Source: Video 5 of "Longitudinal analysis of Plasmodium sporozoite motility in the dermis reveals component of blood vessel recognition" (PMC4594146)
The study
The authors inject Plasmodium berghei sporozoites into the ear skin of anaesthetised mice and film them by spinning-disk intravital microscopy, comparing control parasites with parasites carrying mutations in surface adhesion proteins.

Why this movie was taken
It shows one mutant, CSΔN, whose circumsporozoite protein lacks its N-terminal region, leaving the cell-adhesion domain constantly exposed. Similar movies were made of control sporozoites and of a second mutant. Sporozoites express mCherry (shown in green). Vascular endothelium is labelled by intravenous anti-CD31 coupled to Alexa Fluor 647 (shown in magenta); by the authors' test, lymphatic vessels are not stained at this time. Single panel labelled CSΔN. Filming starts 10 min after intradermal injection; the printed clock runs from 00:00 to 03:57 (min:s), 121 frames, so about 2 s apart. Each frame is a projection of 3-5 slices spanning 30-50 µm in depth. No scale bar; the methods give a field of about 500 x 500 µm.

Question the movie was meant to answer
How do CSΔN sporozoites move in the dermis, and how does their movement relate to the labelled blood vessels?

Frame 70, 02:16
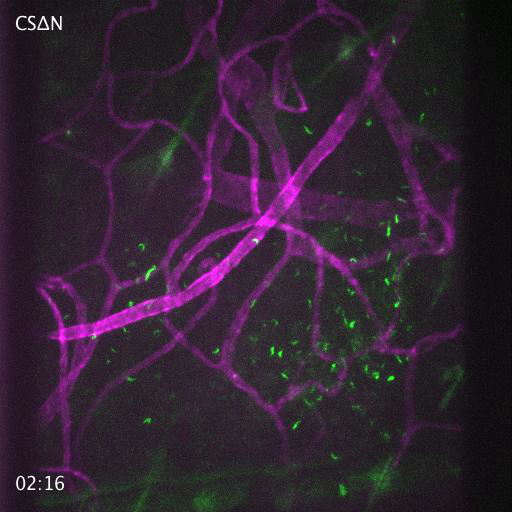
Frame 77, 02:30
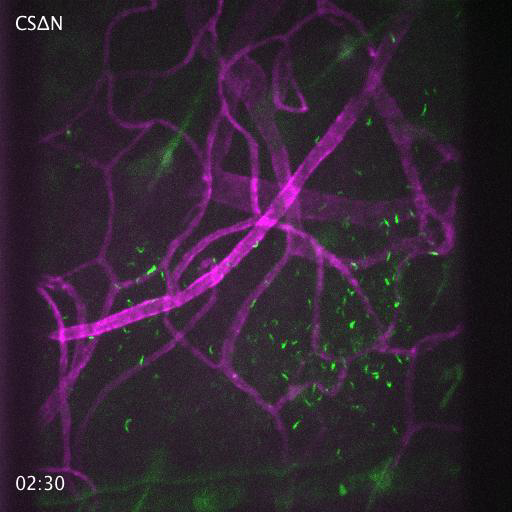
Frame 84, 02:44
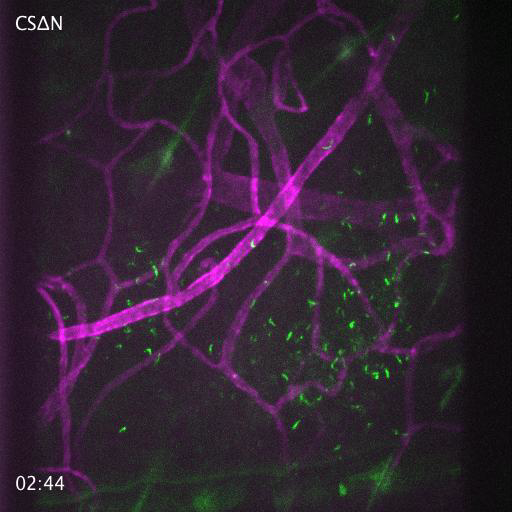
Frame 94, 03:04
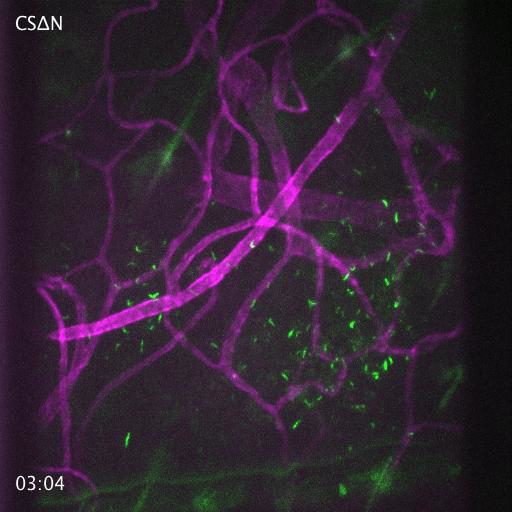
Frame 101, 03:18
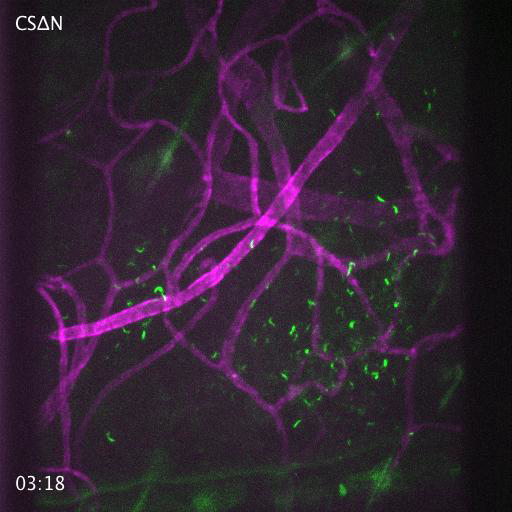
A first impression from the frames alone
A parasite arrives at the trunk, folds over it, turns in place, then stops turning, within one continuous stay. Seen: the cell follows the wall, lies over the vessel by about 02:02 as a tight arc, makes about one turn around 02:42-03:04, then keeps one position and orientation from about 03:06 to 03:57. Nearby cells keep moving, so this is not loss of focus or general immobilisation. Established: free carriage by flow would remove a cell from the lumen quickly. Inference: active circling giving way to arrest could be firmer adhesion through exposed CSP, motor pausing, or slow invasion. It is the best candidate here for a staged interaction with the vessel.

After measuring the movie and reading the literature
Parasite curls at vessel edge, turns twice, stops
One mutant malaria parasite reached a skin blood vessel, curled at its edge, and made two turns with a short rest between before stopping; because a few parasites outside the labelled vessels, including normal ones, also turn and then stop, this is most likely ordinary stop-and-go crawling, which vessels may encourage.

The cell is real and easy to follow. One CSdN sporozoite (of 122 motile tracks) glides in at about 1 um/s, runs beside the trunk vessel, and at frames 62-64 crosses its projected edge and folds into a tight arc. It makes one turn, stops for 12-14 s, makes a second turn, and from about frame 95 holds one position and angle to the end, some 50 s. Drift, repeated frames and focus loss are excluded, and other cells keep moving.

What cannot be tested comes first. Projected stacks cannot place the cell outside, within or inside the wall, and the movie ends during the last stop. Mechanism is therefore inference.

The first reader was right about the arrival, the turning and the late stop, but missed that there are two turns with a stop between. A cell that stops, restarts and stops again has not clearly passed from one stage to another. It also keeps to one margin of a vessel about 14 px wide, so it does not loop round it.

Does the sequence need a vessel? Three further cells outside the vessel mask turn and then hold: two wild type (82 s, 42 s) and one CSdN (67 s). The 82 s cell may lie near a dim vessel, and lymphatics are unlabelled. A TRAP-VAL cell beside a vessel holds 35 s. So the sequence is not confined to labelled vessels or to CSdN, on few cells.

Are vessels neutral? Probably not. Counted per moving second, stops start more often on vessels in all three movies: ratio 1.29 (95% CI 0.93-1.82) in CSdN, 1.35 (0.84-2.13) in wild type, 1.83 (1.12-3.25) in TRAP-VAL; at a looser mask CSdN is 1.50 (1.07-2.08). This counts against a vessel-independent reading, and I withdraw that claim. It does not favour a CSP effect, since CSdN has no larger ratio than the others, with one movie per line. Stop length did not differ.

In wild-type Video 7 one cell turns on a vessel, holds, moves and is lost in the authors' invasion square, so stalled entry stays possible.

The paper plots this track as a bright knot in Fig. 5A and reports circling, slowing and long stays near vessels. A later study reports intermittent low motility at vessels and in tissue. I conclude: stop-and-go gliding in a tight arc, perhaps encouraged by vessels, about 70% likely; only the order of events in one cell is new.

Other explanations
A. Firmer adhesion through exposed CSP. About 8%. For: paper, CSdN spends more gliding time on vessels (40.7% v 28%) and is slower near vessels; stops start more often on vessel in CSdN at the loosest threshold. Against: wild-type and TRAP-VAL ratios are no smaller; the slowing near vessels occurs in all lines, and the paper says CSdN's switch looks normal.
B. Slow or stalled vessel entry. About 10%. For: the wild-type cell in Video 7 turns, holds, moves and is lost where the authors mark invasion. Against: our cell does not elongate through the wall, speed up or vanish; CSdN entry is 0.23% per movie. Untestable without depth.
C. Cell above or below the vessel, overlapping only in projection. Not separable (3-5 slices over 30-50 um); compatible with the best explanation. The fold at the projected edge argues mildly for contact.
D. Permanent arrest or death. About 5%. For: still to the end. Against: stable shape and signal, and one earlier restart.
E. Focus, drift or repeated frames. Excluded.
Remaining 7%: other or unknown.

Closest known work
PMC10205706 (opened by passages): nearest. P. berghei in mouse ear switch on meeting vessels to a low-motility state in repeated stretches alternating with high motility; non-invaders also show it in extravascular tissue. Same: intermittent low motility, more at vessels but also away from them. Differs: wild-type GFP parasites, hidden Markov states, no CSP mutant, no turn-stop order.
PMC4594146 (opened; source): same cell in projection, same class of behaviour. Differs: no timing of turns and stops in single cells.
PMC8033530 (opened by passages): P. yoelii and P. falciparum frequently circle vessels; no arrest described in the passages read.
PMC3406075, PMC12583564 (search openings only, not opened): adhesion turnover; leads only.
LEFT AS NEW: only the order turn, stop, turn, stop in one CSdN cell.

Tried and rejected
First crop missed the cell. Handedness: strong turners are mixed in every movie (17 v 12, 12 v 12, 6 v 11), so uninformative. Looping round the vessel: rejected, cell keeps to one margin. Brightening as entry: likely overlap. False filter hits not counted: (232,147), (295,425), (318,433), (247,414) in Video 2 and (421,234), (328,388) in the main movie. A dim TRAP-VAL cell on the mask at (188,135) also changes shape and then holds about 46 s, too poorly resolved to count. WITHDRAWN from my first draft: 'neither the vessel nor the mutation is needed, and stops are no more frequent on vessels'. A check, normalised to moving time, shows more stops on vessels.

